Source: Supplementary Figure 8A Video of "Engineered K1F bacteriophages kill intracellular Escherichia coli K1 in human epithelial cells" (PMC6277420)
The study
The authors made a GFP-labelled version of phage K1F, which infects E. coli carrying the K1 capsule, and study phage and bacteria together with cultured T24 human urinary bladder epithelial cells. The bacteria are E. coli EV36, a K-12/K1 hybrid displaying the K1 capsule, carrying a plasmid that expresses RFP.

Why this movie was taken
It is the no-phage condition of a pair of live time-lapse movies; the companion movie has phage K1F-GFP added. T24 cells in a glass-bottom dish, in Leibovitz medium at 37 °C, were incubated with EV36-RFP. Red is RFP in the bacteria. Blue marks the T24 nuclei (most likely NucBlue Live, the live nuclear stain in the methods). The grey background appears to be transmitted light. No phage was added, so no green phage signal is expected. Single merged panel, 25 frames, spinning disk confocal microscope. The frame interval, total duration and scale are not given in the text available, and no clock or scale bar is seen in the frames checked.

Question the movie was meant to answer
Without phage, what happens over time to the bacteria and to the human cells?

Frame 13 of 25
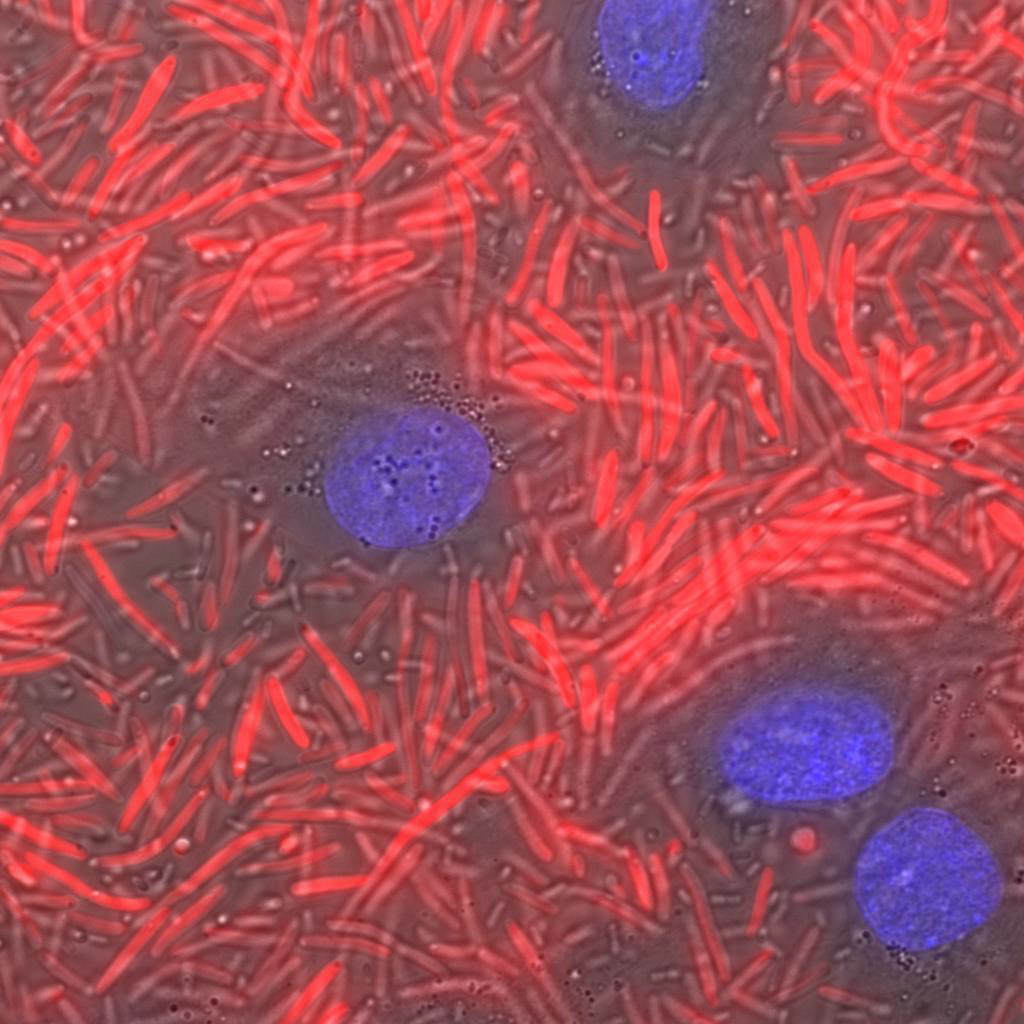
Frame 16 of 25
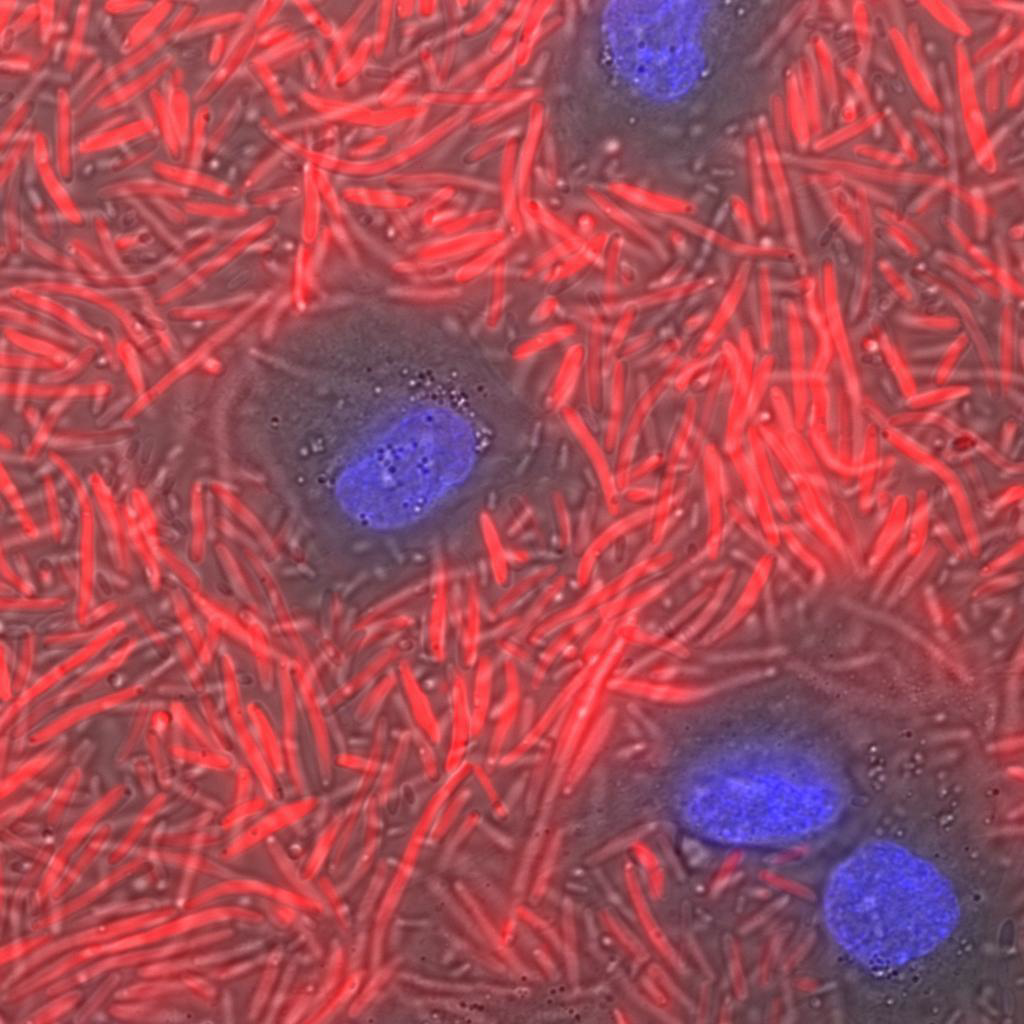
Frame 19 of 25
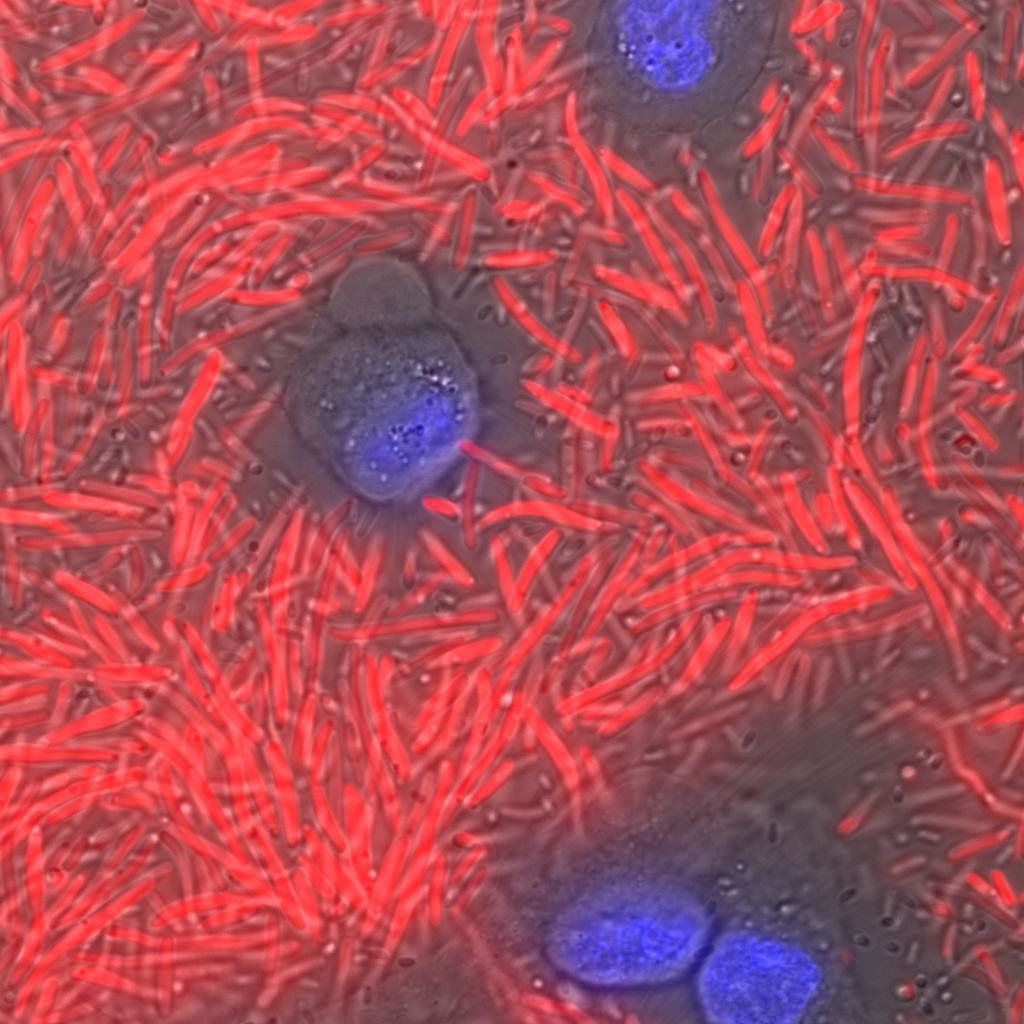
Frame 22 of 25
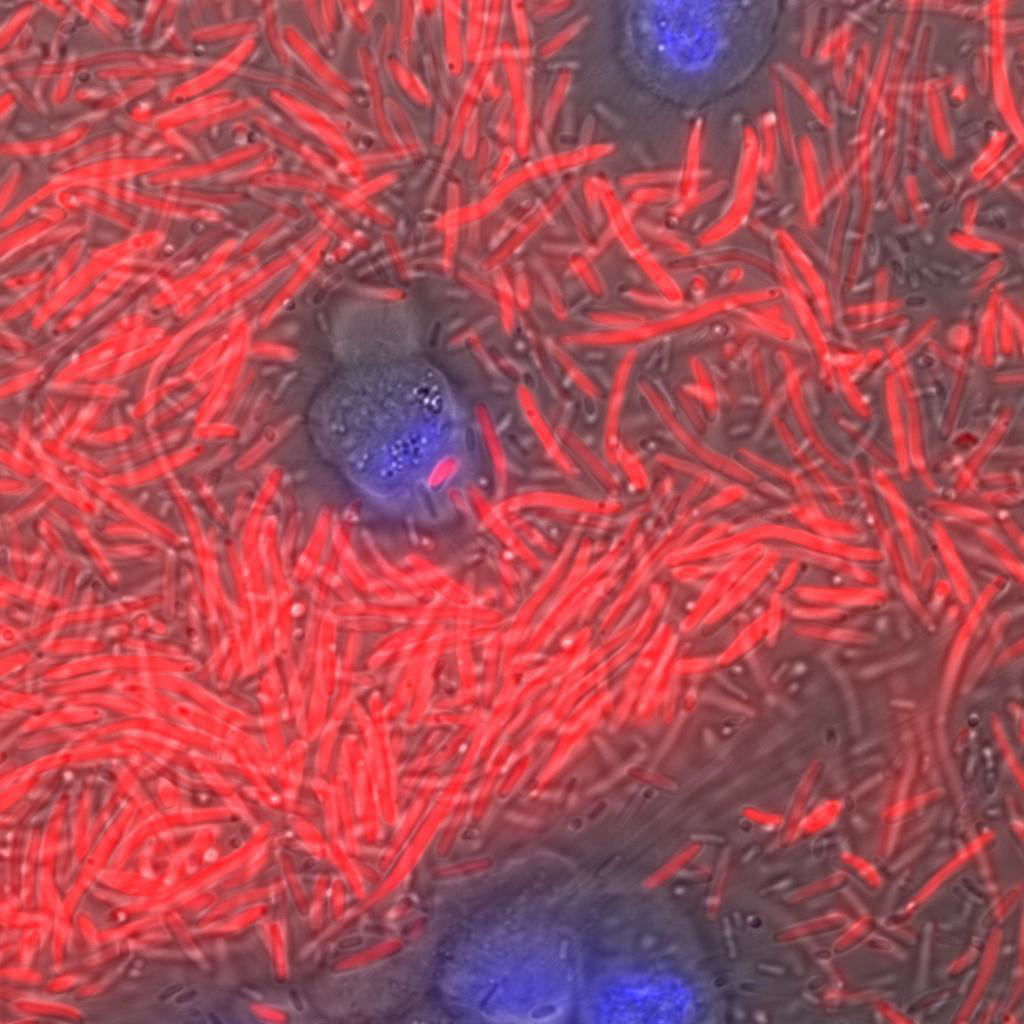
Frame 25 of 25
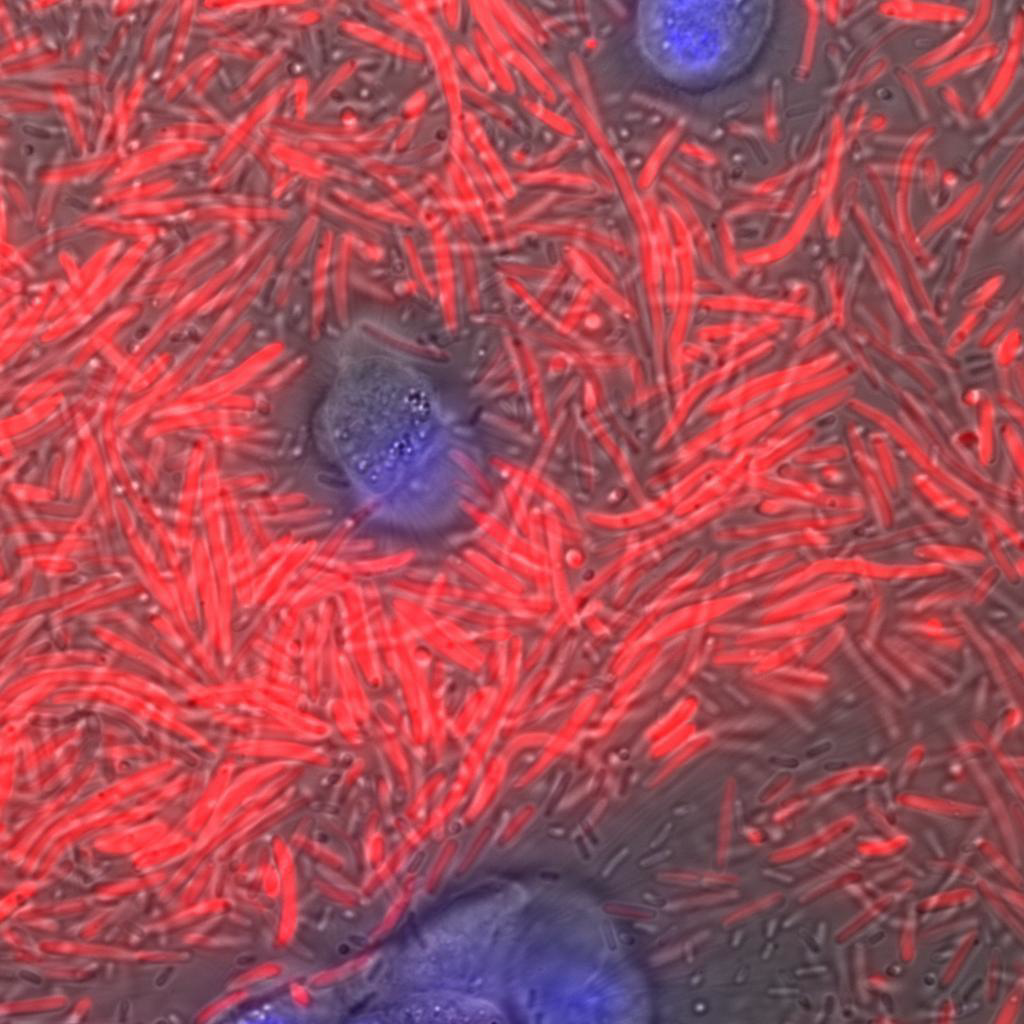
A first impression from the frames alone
A convergence point in the bacterial alignment pattern persists and travels toward the central host cell. Seen: from about frame 18, rods in this region splay from a fan-like vertex. The vertex is recognisable in nearly every later frame, although its constituent rods are hard to follow. By eye it lies far from the central cell in frames 18-19, nearer in 21-23 and nearest in 24-25, a net shift of more than one host nucleus length. The notes describe bundles, arcs and a late fan, but not one persistent moving structure. Known: layers of aligned rods can carry orientational defects that move through growth stress or self-propulsion. Inference: the vertex may be such a defect, driven by growth, or pushed by the lower host pair as it invades the layer. The second option would mean a dying host mechanically reorganises its bacterial surroundings.

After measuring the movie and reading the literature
A fan in crowded bacteria, continuity unproven
In a crowded layer of E. coli around dying human cells, a fan-shaped fault in the bacteria's alignment is seen at the layer's edge and later deeper inside it, but the measurements cannot show that it is one fault that moved rather than one fault replaced by another.

Late in this no-phage movie, RFP-labelled E. coli crowd around shrinking T24 cells. The first reader saw a fan vertex, took it as one persistent moving structure, and suggested a defect driven by growth or pushed by the lower host pair.

The deciding test came out mostly against continuity. Over 30 combinations of smoothing and linking distance, a full track through frames 16-25 appears in 4 of 30 for RFP and 0 of 30 for transmitted light. The step from frame 20 to 21 links in 8 of 30 in each, only with large gates and coarse smoothing. My low shuffle probabilities (0.002-0.004) belong to that favourable corner; overall 10 of 30 red and 1 of 30 green settings pass 0.05, uncorrected.

What is seen is narrower. In one field of one movie a fan is visible, and a winding-number method checked on synthetic defects puts a +1/2 defect there. It lies at the lower margin of the layer in about frames 16-20 (y 918-986) and 100-150 px inside in about 21-25 (y 778-834). The late position is more than one nucleus length closer to the central cell: 332 against 528 px. At finer scale, frame 21 holds the lower vertex, a -1/2 and a separate upper vertex, so hand-over is at least as likely as one moving defect. The fan is not special: another + chain of 11-13 frames lies beside the central cell, and the region's stability ranks about 34 of 144 windows.

Cause is untested. Bacterial flow could not be measured. If one defect did move, it went across its head axis (194 px across, -17 along), unlike head-first motion in growing colonies. The host nuclei move down and left, out of the frame; they do not invade the layer. The layer edge recedes 34 px while the vertex position changes 156 px. A host contribution remains possible. Crowding with border-parallel rods is the simplest account, by inference.

The paper reports only growth and host damage; Fig. S8 shows frame 1. Its legend gives 1 min pictures for 2 h, which does not match 25 frames, so speeds cannot be stated. None of the four other movies has a dense layer in the frames viewed. Half-integer defects in E. coli layers are known (PMC6180060). Only the setting beside human cells is left as new. Low interest.

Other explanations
1. Hand-over: the edge vertex is lost or left behind and another forms deeper. About 45%, at least as likely as one conserved defect. For: the sweep; two + and one - in frame 21 at S=30. Against: at S=40-50 a + continues; director-patch matching, which recovers a known shift, gives (12,-40) then (-20,-56) at 19-21 with scores 0.87 and 0.74, although zero shift already gives 0.70 and 0.43.

2. Chance linking of unrelated vertices throughout. About 15%. For: 20 of 30 red and 29 of 30 green settings do not beat shuffling (also). Against: visible fan, low p at coarse scale.

3. Pushed or reordered by the dying host pair. About 20% as a contributor; untested. For: edge recedes as host body fills the bottom; vertex-to-nuclei distance 195-252 px in 18-25. Against: nuclei go down and left, out of frame, fastest downward when the vertex is still; the edge moves 34 px while the vertex position changes 156 px. 'Invades the layer' is not supported.

4. Head-first self-propulsion. Under 10%. Against: if it is one defect, net 19-25 is -17 px along the mean head and 194 px across it; growing E. coli colonies move +1/2 head-first.

5. Splice, repeat or drift artefact. Under 5%: frames differ; central nucleus moves under about 30 px vertically in 17-25.

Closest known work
Nearest, opened in passages: PMC6180060. Growing single-layer E. coli colonies form +1/2 and -1/2 defects, +1/2 go head-first to the periphery, rods are tangential at the edge, and +1/2 are rarely ejected inward. Same: E. coli rods, half-integer defects, edge-parallel rods. Differs: agarose without host cells. Left as new: only the setting beside live human cells; inward motion is not established.
PMC11135144 (opened in passages): +1/2 defects in multilayered B. subtilis swarms, about 1 s lifetimes, forward motion. Differs in species, motility and timescale.
PMC9653230 (opened in passages): simulated confined growing rods align with walls, plus an E. coli image. Differs: fixed walls.
Not opened, abstracts only: PMC5493932 (E. coli in slits), PMC6533293 (B. subtilis chaining biofilm), PMC11754464 (Myxococcus).
Eight searches found no paper on orientational defects in bacterial layers around live mammalian cells; titles and abstracts of open papers only.

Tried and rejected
Settings-independent track: failed, 4 of 30 red and 0 of 30 green. Chains at S=30 or gate 100: not longer than shuffled. Image-correlation velocity: unreliable. Drift by fixed debris: correlations near 0.1, uninformative. Fan as unusually stable region: rank 33-35 of 144. Head-first propulsion: not supported. Pair invading the layer: not supported. Replication: 0 of 4 other movies testable. Not possible here: inert obstacles, non-motile bacteria.

